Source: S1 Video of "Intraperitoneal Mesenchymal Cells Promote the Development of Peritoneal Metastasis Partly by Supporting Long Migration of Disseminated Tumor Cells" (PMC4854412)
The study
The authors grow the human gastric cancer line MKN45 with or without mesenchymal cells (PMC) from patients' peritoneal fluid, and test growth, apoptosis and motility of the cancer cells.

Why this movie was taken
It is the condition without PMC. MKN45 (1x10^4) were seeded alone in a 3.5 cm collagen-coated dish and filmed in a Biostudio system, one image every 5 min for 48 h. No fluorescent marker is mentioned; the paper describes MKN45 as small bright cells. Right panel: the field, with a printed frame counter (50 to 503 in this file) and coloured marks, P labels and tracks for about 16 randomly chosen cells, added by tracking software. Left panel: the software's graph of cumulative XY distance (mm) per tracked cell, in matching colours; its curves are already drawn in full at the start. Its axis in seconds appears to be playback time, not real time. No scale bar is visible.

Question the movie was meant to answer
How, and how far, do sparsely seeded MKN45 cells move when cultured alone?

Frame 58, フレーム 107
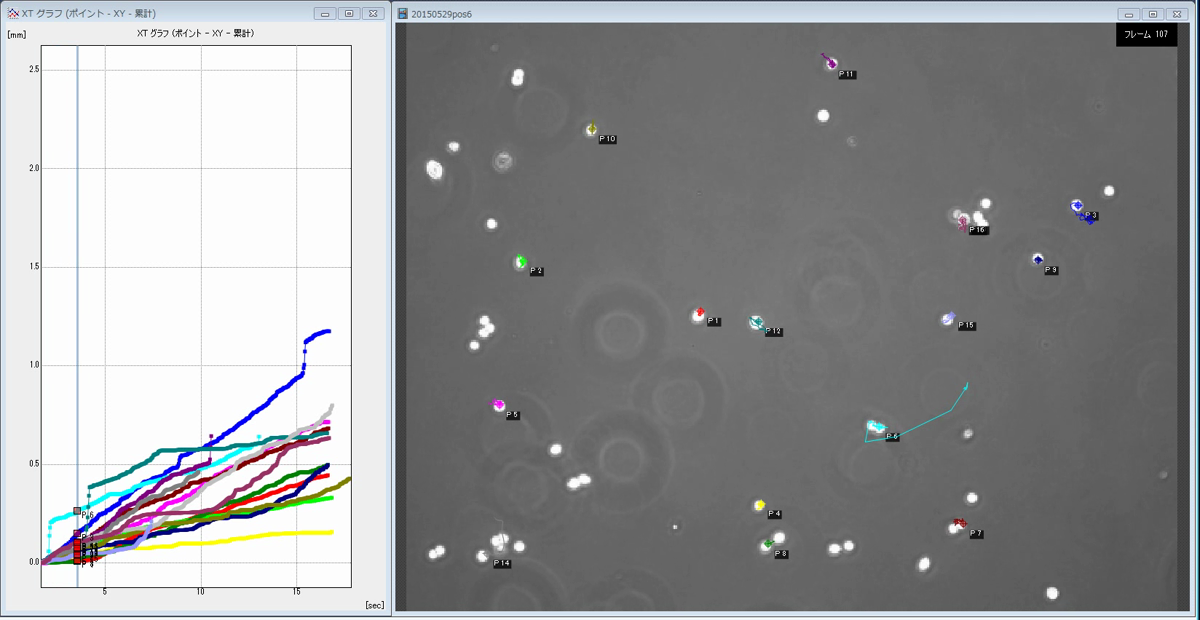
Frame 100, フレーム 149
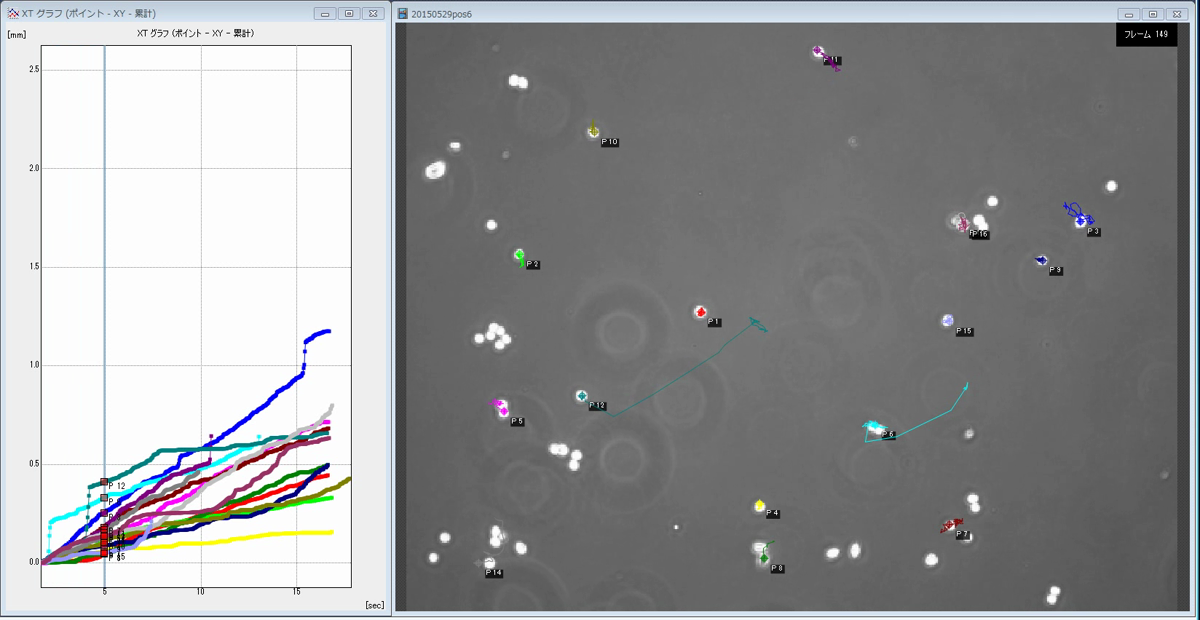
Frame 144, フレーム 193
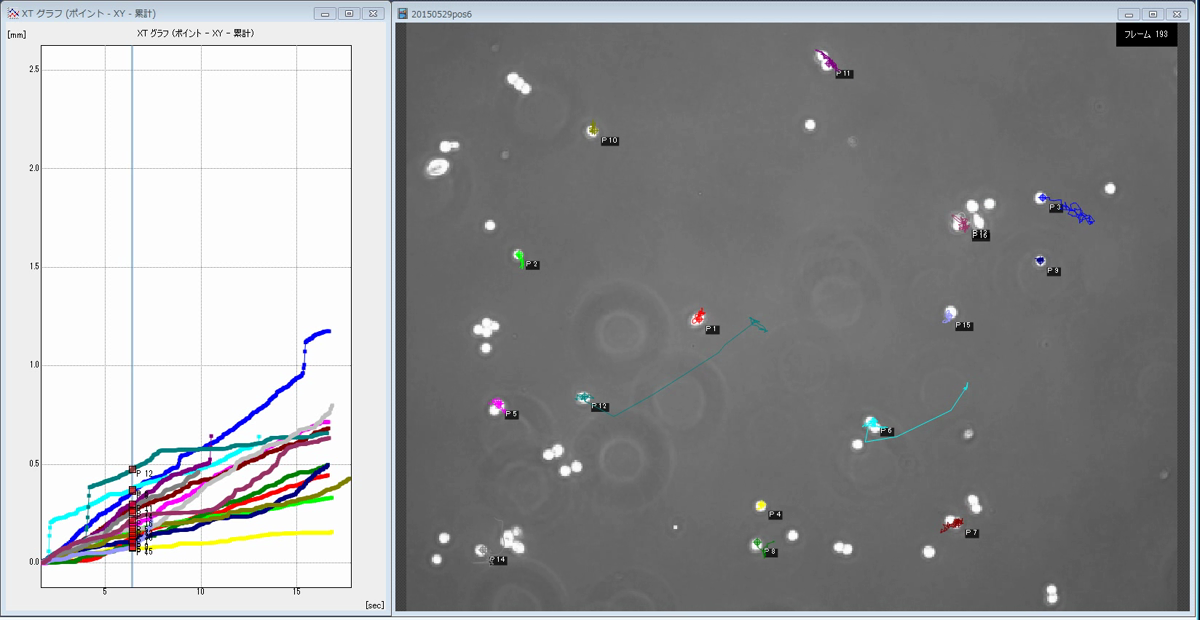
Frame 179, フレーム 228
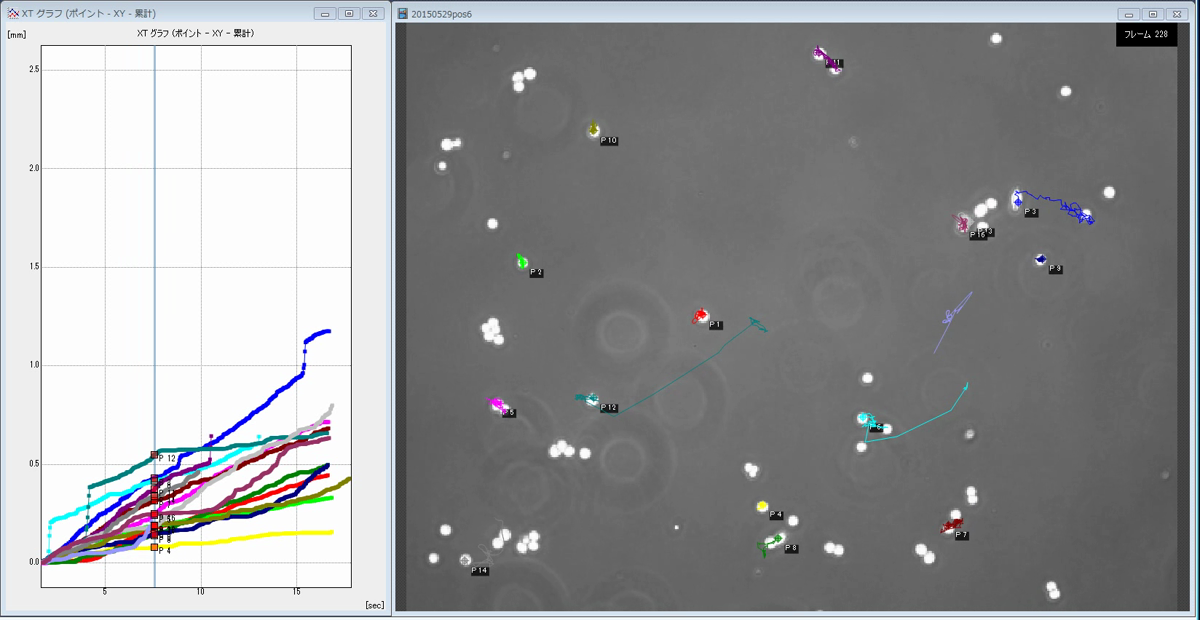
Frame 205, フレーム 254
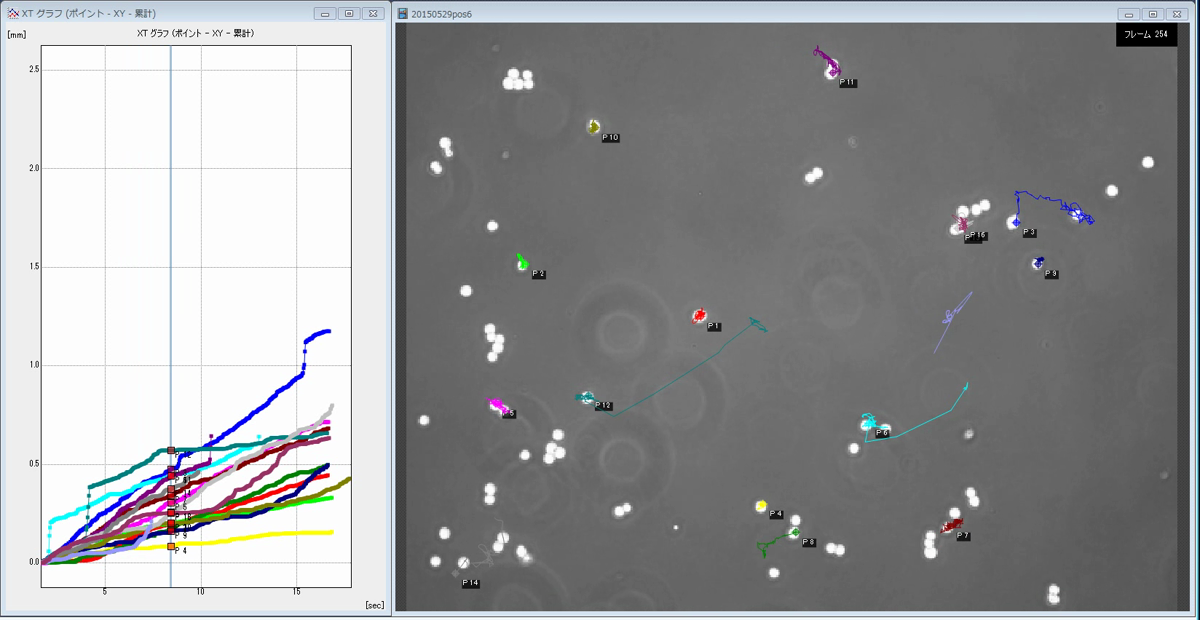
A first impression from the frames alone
Attached cells let go within minutes of becoming doublets, so division may shed cancer cells in pairs. Several long-resident single cells widen into two lobes with no arrival seen, then leave as a joined pair within about 5-20 min. This happened at separate sites and times. From other work, mitotic cells dismantle integrin adhesions and can strengthen adhesion to neighbours. In a line that already grips collagen weakly, each mitosis could be a window for release. The inference is that proliferation itself could generate free two-cell units able to reseed, without an invasive programme. P14 and P11's former neighbour left without a clear doubling, so division is not the only route.

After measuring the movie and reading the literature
Dividing cancer cells can come loose in pairs
In a film of gastric cancer cells on a dish, 6 of 11 resident cells that appeared to divide left their spot within about 20 minutes (5 stayed), which is a much higher leaving rate than for undivided cells, although about 10 undivided cells also left.

What cannot be tested comes first. The films have no DNA marker, no adhesion measurement and no division block, and I scored events by eye, not blind. Mitosis is read from shape.

MKN45 grip this dish loosely. Most stay as bright round bodies, while free cells drift one way: 46 of 47 measured paths go down-left. Of 11 apparent divisions of single resident cells, 6 left their spot within 5-20 min and 5 stayed. P6 is the clearest: one round cell to frame 8, two lobes at 9-12, gone as a pair at 13. P12 does the same at 69-72. P15 is only elongated before it leaves, and P6's second departure is partly hidden by track paint. Two cases are new: P3 at 215, which merely hops to a nearby group, and a spread giant cell that rounds up, splits into three and vanishes near frame 160. P11 leaves from within a group. P3 at 414 is spoiled by a passing object.

Collision is the main rival. Four watched contacts raised the bright area 1.9-2.1 times; the divisions gave about 1.0-1.5. P12 reaches 1.5, and P15 and the second P6 event are not settled by area. Among 49 contact-like doublings, one track ended within four frames, against 4 of 37 low-area ones. That comparison is weak: two of the four are events I do not accept, and the scan found only two of my six.

Leaving is much more frequent after division: 6 in about 3 hours, against about ten undivided cells in 452 cell-hours. The ratio near 90 is surely inflated; under pessimistic counts it is 9 (p = 0.0015). Still, undivided departures outnumber the others, so division is a risky moment, not the main route. In the second movie five dividing cells left within 4-7 frames, six stayed and seven were unclear; no baseline was measured there.

Seen: splitting, leaving as joined cells, and for P6 and P12, settling again. Untested: integrin release as the cause and any role in metastasis. The nearest paper opened shows that mitotic cells weaken matrix adhesion and strengthen neighbour adhesion, and mitotic shake-off is standard practice. What is left as new is the count and timing of unforced release in MKN45.

The source paper says some cells detached and flew off, possibly by convection, and plots those runs among its tracks (Fig 4A), without mentioning division.

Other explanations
1. Collision with a drifting cell makes the pair and knocks it loose (about 10%). For: free cells cross often; P3 at 414 fits; P12's ratio reaches 1.5; P6 at 341 and P15 cannot be settled by area. Against: area of P6 at 9 (about 1.0), the giant cell (1.25-1.5) and P3 at 215 (1.1-1.3) against 1.9-2.1 for watched contacts.
2. A two-lobed body feels more drag, with no loss of grip (about 12% as sole cause). For: a steady one-way current. Against: contact-made pairs have the same outline, and only 1 of 49 contact-like doublings ended within 4 frames. This is weak, because the scan recovered only 2 of my 6 departures.
3. Dying or blebbing cells mimic division (about 5%). For: the paper reports 10.9% apoptosis at this density at 48 h. Against: equal smooth bright lobes; P6 and P12 remain for hours after settling.
4. Observer selection (about 3% as the whole effect, but it surely inflates the ratio). Events were chosen by eye, and divisions that stayed are easier to miss. The pessimistic count still leaves ratio 9, p = 0.0015.
5. A general disturbance of the dish: departures are spread over the film and neighbours stay, so unlikely.

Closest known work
Nearest opened: PMC10104879 (passages). In mitosis, integrins weaken matrix adhesion and strengthen adhesion to neighbours (HeLa force measurements); mitotic cells are harvested by shake-off or washing. Same: weak grip in mitosis with cohesion. Differs: force probe, and the authors see it as preventing delamination, not spontaneous release.
PMC7847029 (passages): uses mitotic shake-off and tests clustering of mitotic breast cancer cells; no spontaneous pair release in the passages read.
PMC5505699 (passages): mitotic de-adhesion drives entosis, another outcome of the same loosening.
PMC6122981 (abstract in search only): CDK1 links division to adhesion disassembly.
PMC10964716 (abstract in search only): mastl-deficient zebrafish embryos lose cells after faulty mitosis.
Left as new: only the timing and the counts of spontaneous release (6 of 11) in MKN45 without shaking. Five searches did not find this; they match titles and abstracts only.

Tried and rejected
P3 at 414 rejected as division (passing object). Frames 79 and 90 rejected as divisions (area ratio 1.86). Frames 219 and 10 left unclassified. The automatic departure list (35) had false hits where labels or paint hid a cell (P2, P5, P1, P6), removed by eye. The automatic doubling scan (97 candidates) mostly finds contacts and missed 4 of my 6 departures, so it could not give an unbiased comparison (4 of 37 against 1 of 49). In S2 the scan also fires on PMC and shape flicker, so no rate is given. Divisions inside groups could not be counted reliably.

